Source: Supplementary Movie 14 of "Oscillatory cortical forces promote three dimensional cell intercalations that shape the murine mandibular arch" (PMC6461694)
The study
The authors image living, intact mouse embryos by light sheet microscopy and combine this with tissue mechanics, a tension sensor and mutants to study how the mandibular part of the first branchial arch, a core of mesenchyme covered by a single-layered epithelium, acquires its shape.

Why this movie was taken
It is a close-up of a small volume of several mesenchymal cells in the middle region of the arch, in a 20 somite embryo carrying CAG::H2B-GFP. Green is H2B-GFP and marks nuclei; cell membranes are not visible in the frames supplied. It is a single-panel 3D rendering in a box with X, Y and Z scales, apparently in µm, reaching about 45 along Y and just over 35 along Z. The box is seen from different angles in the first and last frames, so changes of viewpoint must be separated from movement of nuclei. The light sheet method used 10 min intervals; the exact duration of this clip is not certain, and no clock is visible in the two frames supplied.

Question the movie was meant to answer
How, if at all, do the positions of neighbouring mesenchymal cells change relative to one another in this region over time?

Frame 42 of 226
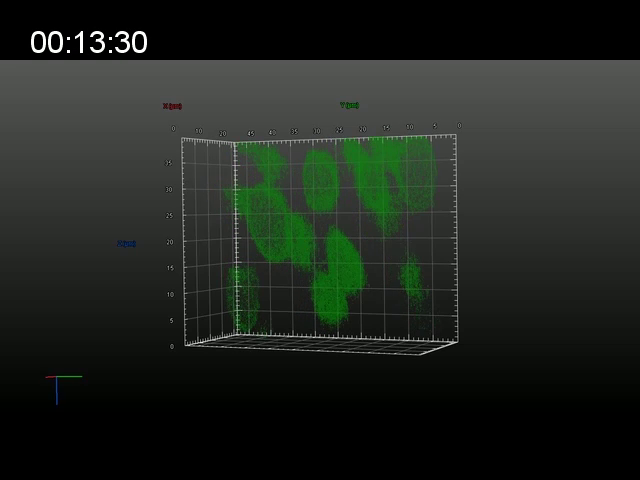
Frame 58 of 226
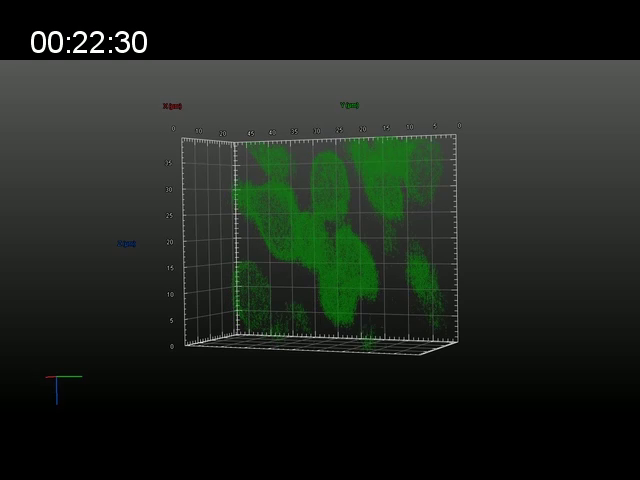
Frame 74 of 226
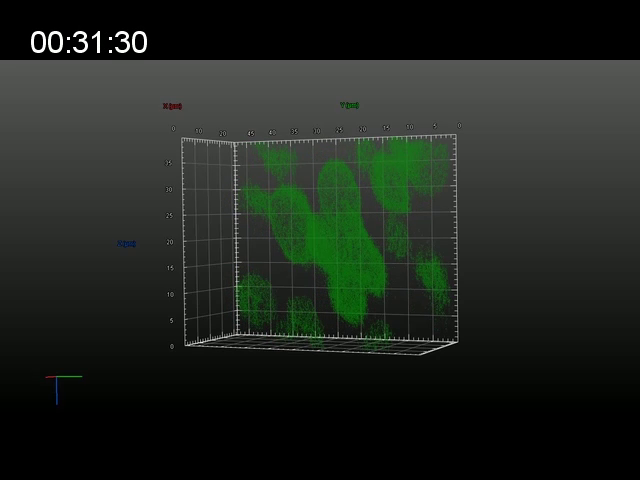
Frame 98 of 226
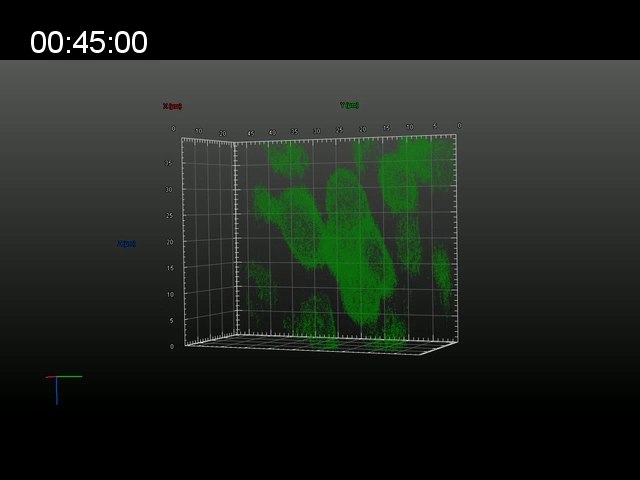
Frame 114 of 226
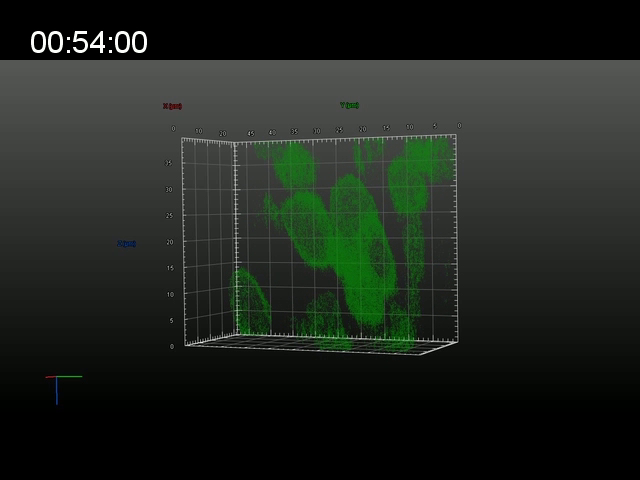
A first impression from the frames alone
Vertically stacked nuclei end up side by side, as in a 3D rearrangement along a mostly hidden axis. Seen: the central nucleus's top sinks from about 37 to 30 µm in Z while the low-Z tip stays near one height until about 1:07:30. The pair's upper outline seems to rise from about 21-22 to about 26 µm, so the two move in opposite directions along Z. The closing turn shows the elongated nucleus (probably the pair's upper member) well deeper in X than the central nucleus, whereas in the opening turn they lay at similar depth. Inference: the group shortens along Z and spreads along X, so much of any neighbour exchange would be invisible from a fixed viewpoint. Oriented mesenchymal intercalation is established in general, but contacts are not shown here.

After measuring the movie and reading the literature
Jaw-arch nucleus slides down beside its neighbours
In one movie of a living mouse jaw arch, one nucleus moves down from above a small group to lie roughly level with a neighbour about 9 µm away in depth; most of that depth gap was already there at the start, and the published paper already shows the insertion.

Neighbour exchange itself cannot be tested here: the clip shows nuclei only, without membranes or drift-corrected tracks. What follows rests on one group of five nuclei in one movie.

The first reader proposed that vertically stacked nuclei in the middle of the mouse mandibular arch end side by side because the pair's upper member moves deep along an axis the camera hides.

The vertical part is real. The view is fixed between the turns and contains 21 volumes. The top of the central nucleus sinks from about 37 to 30 µm while the lowest tip stays near 3-6 µm. The upper edge of the pair's upper nucleus rises from 21 to 26 µm, but its centre only about 2 µm. That nucleus can be followed into the elongated late one, and the paper's coloured figure agrees.

The depth part needs correcting. The static turns at each end allow true parallax. I fitted a camera to the drawn box (0.23 px rms) and measured depth by triangulation and ellipsoid fitting. The central nucleus was already about 7 µm nearer the viewer than its later partner at the start; at the end the gap is about 9 µm (6 to 11 by method). The lower member's gap goes from about 4-6 to 8 µm. The central nucleus came down in its own plane, in front of the pair.

Nine of ten pair distances shortened; one lengthened by 1 µm. The central-upper distance fell from 17 to 10 µm. A rigid turn of 36° explains much of the change (residual 5.2 to 2.9 µm) and, if centre errors reach 1.5 µm, the remainder is within noise; but rotation cannot shorten distances. Rotation with uniform packing fits to 1.5 µm, so exchange is not proved. The modest spread in depth (3.1 to 4.8 µm) may be embryo roll. Few opening fits converged well (2 of 7), so errors are larger than the quoted spreads.

The biology is already published. The legend states that one central nucleus intercalated along its long axis. Fig. 3c shows these nuclei in colour, and Supplementary Fig. 3C draws and counts the stacked-to-side-by-side change: 30 of 48 middle groups against 2 of 44 distal. I found no depth figures for this group; they are a small refinement.

By eye, the distal and Wnt5a-mutant clips show no obvious insertion; no other movie was measured. For reuse: the burned-in clock advances 4.5 min per volume, whereas the legend gives 10 min.

Judgement: a sound description of a published event, with an unsupported claim about starting depth.

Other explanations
1. Whole-group rotation or roll of the embryo. FOR: best rigid fit turns the group 36° and cuts the residual from 5.2 to 2.9 µm; lower nuclei go deeper (dX/dZ slope -0.25). AGAINST: rigid motion cannot shorten distances; 2.9 µm is above the 95th percentile (2.61) for 1 µm centre errors, but near the median (2.72) for 1.5 µm errors, so that test is not decisive; nine of ten distances shortening, C-U and C-B by about 7 µm, is the stronger evidence. Rotation probably contributes (70%); sole cause 20%.
2. Rotation plus packing together, without neighbour exchange. FOR: rotation plus uniform shrinkage by 0.74 leaves only 1.5 µm. AGAINST: needs strong local compaction; U-B does not shrink. Five points cannot separate it from insertion (35%; overlaps the best explanation, since converging centres are what insertion looks like without membranes).
3. Real widening in depth (the first reader's idea). FOR: X spread 3.1 to 4.8 µm. AGAINST: small, five nuclei, confounded with roll, and depends on the fit (15%).
4. Artefact of viewpoint or splicing. AGAINST: calibrated camera, fixed view from about frame 20 to 178, steady sink. 5%.
5. Wrong identity of the elongated nucleus. AGAINST: continuous track and the paper's colouring. 5%.

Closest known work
Nearest, opened: PMC6461694 (source). Same cells, same insertion along the short axis. Left as new: only the depth gap and pair distances for this one group.
PMC7327709 (same laboratory, opened at keyword passages): describes the earlier result as largely centripetal intercalations that prevent radial expansion, and suggests arch movements may include a mediolaterally biased component. Differs: measures stiffness along three axes, not cell positions, and stresses the distal arch.
PMC10247533 (abstract only): radial intercalation of 3D rosettes in mouse axial mesoderm; different tissue.
PMC2759537 (abstract only): 3D cell rearrangements in chick somite formation; different tissue.

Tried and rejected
Limited-angle tomographic reconstruction from the turning frames: too smeared in depth for the opening to give centres; used only as a starting guide. Triangulating the hole in U at the end: 5.7 px residual, not used. Depth during the fixed view: not recoverable, so only start and end are 3D. The 3D rigid-motion test: inconclusive at 1.5 µm centre error. Literature searches gave no other account of this event.

